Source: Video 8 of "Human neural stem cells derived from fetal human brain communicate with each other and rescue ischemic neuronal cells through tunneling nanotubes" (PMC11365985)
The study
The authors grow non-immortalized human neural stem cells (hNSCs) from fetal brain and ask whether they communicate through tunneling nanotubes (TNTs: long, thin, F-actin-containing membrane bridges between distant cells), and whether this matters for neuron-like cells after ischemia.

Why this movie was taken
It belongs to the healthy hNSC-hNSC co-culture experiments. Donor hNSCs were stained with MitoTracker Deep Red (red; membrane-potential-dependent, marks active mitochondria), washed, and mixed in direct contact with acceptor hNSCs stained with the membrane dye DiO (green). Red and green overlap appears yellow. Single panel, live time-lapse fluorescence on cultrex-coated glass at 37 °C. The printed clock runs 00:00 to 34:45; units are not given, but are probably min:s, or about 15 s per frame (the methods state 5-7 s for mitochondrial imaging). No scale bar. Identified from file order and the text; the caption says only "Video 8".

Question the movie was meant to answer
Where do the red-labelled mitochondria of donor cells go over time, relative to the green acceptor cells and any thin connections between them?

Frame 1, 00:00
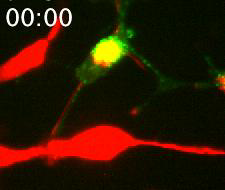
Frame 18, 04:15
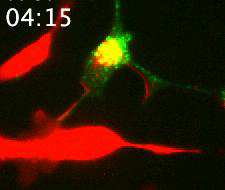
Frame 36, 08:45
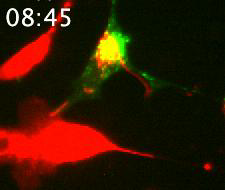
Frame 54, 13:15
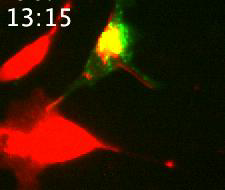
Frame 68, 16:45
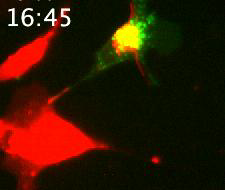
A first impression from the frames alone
The bridge's MitoTracker bodies look as dim as the acceptor's own mitochondria, not as bright as donor material. Seen: donor somata and even the donor's retraction bead are saturated or nearly so. The bridge bodies are far dimmer and resemble the thread-like mitochondrion in the acceptor's branch, and the bridge carries DiO along much of its length. The acceptor and its DiO-positive neighbour are already MitoTracker-positive at 00:00. Inference: the bridge may be an acceptor process holding acceptor mitochondria that took up released dye, so movement toward the acceptor's cone would be withdrawal home rather than transfer. Thickness confounds this, because a thick soma or bead stacks many mitochondria.

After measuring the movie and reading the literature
Bridge brightness cannot show whose mitochondria these are
In one movie presented as mitochondria passing from a red-labelled stem cell to a green one, the single thin bridge looks like an arm of the green cell, but the red bodies in it are sometimes as dim as that cell's own and sometimes brighter, so brightness does not say which cell they came from.

The first reader argued that red bodies in the bridge look as dim as the acceptor's own mitochondria and so may belong to it. For this single bridge, the anatomy supports part of that; the brightness argument does not.

Brightness first, because it goes against the claim. In frames 1-8 the bridge is no brighter than the acceptor's branch (0 of 8 frames), but in frames 12-31 it is brighter in 18 of 20 and in 50-58 in 9 of 9. Varying trim and threshold leaves the early result unchanged, but moves the others to 11/20-20/20 and 2/8-9/9, so part of the excess lies near the glowing donor. Thin donor material is not uniformly bright either: sheet spots rise only 8-32 above their surroundings, and thin-region bodies in a movie without a labelled acceptor span 26-249. The first reader's refuting condition is largely met. Brightness cannot assign origin.

The bridge itself reads best as the acceptor's arm. DiO exceeds background at its donor-side tip in 130 of 130 frames, and phase shows a spearhead-ended process leaving the acceptor, lying on the donor lamella and later merging with the acceptor's cone. Of nine tracks of at least eight points, none starts at the donor end and travels down the bridge; two move toward the acceptor from within the DiO-positive process. However, both separate from a body that abutted the donor edge, and bridge red rose after frame 16. Entry before about frame 72 is hidden. An open tube with DiO spread along it is not excluded.

The red label's source is untested. The acceptor is already red at 00:00 after 24 h of co-culture: organelles received earlier, or its own mitochondria stained by dye. The paper raises dye diffusion and finds no Transwell signal and little with conditioned medium; its SH-SY5Y cultures agree. That weakens free leakage, but contact-dependent dye transfer with a negative Transwell is reported for MitoTracker Red, and Deep Red reaches recipient mitochondria without organelles in astrocyte-neuron cultures.

So this movie does not show a mitochondrion leaving the donor, and does not show that the bodies are the acceptor's. There are no independent repeats: Videos 9 and 10 are the same field. A genetic tag in donor mitochondria would decide it. The caution is already in print; its application to this field is the only new part.

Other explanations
1. Donor-to-acceptor transfer through an open bridge during the movie, about 0.25. For: brighter bodies, rising bridge red and bodies abutting the donor edge. Against: 0 of 9 tracks seen leaving the donor end, though early entry is hidden; DiO process with its own tip.
2. Donor mitochondria received during the 24 h before imaging and now moving in the acceptor's process, about 0.35. Nothing in the pixels separates this from rival 3. For: the paper's direct-contact result.
3. The acceptor's own mitochondria stained by transferred dye, about 0.35-0.4. For: acceptor red at 00:00; Deep Red passes to recipient mitochondria without organelles; MitoTracker Red does so by contact with a negative Transwell. Against: Transwell none and conditioned medium rare; Supplementary Fig. 2 likewise shows signal only in direct contact with SH-SY5Y. This argues against free leakage, not contact-dependent dye transfer.
4. Thickness, condensation, focus, donor glow or saturation set the brightness, compatible with all of these. For: the same process goes from about 50 to 130 within minutes; thin-region bodies in Video 6 span about 26-249; the excess shrinks with distance from the tip.

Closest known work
Nearest: PMC13030966 (opened by passages). Same: MitoTracker, Deep Red included, reaches recipient mitochondria without organelle transfer in a neural co-culture. Differs: astrocytes to neurons, dual GFP label, no bridge studied, contact not needed.
PMC10917768 (opened by passages). Same: dye signal moves without equating to mitochondrial transfer, needing contact, Transwell negative. Differs: MitoTracker Red, macrophage, 293T and red blood cell systems.
PMC11365985 (source, opened): same field, read as transfer.
PMC6341166 (not opened; abstract): asks whether neuronal TNTs are open-ended.
Left as new: only the observation on this one field that the bridge is DiO-positive to its tip and that no track is seen leaving the donor end.

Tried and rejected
Diffuse red in bridge gaps as a marker of cytoplasm: the donor tether is equally faint. Summed bridge red as conservation test: unstable near the bright donor. Bar on the donor sheet at frame 40 as a single donor mitochondrion: phase shows a curved dark line there, probably a fold. Late-frame excess as a robust difference: 2/8 to 9/9 depending on trim and threshold. Replication in Videos 9 and 10: same field.

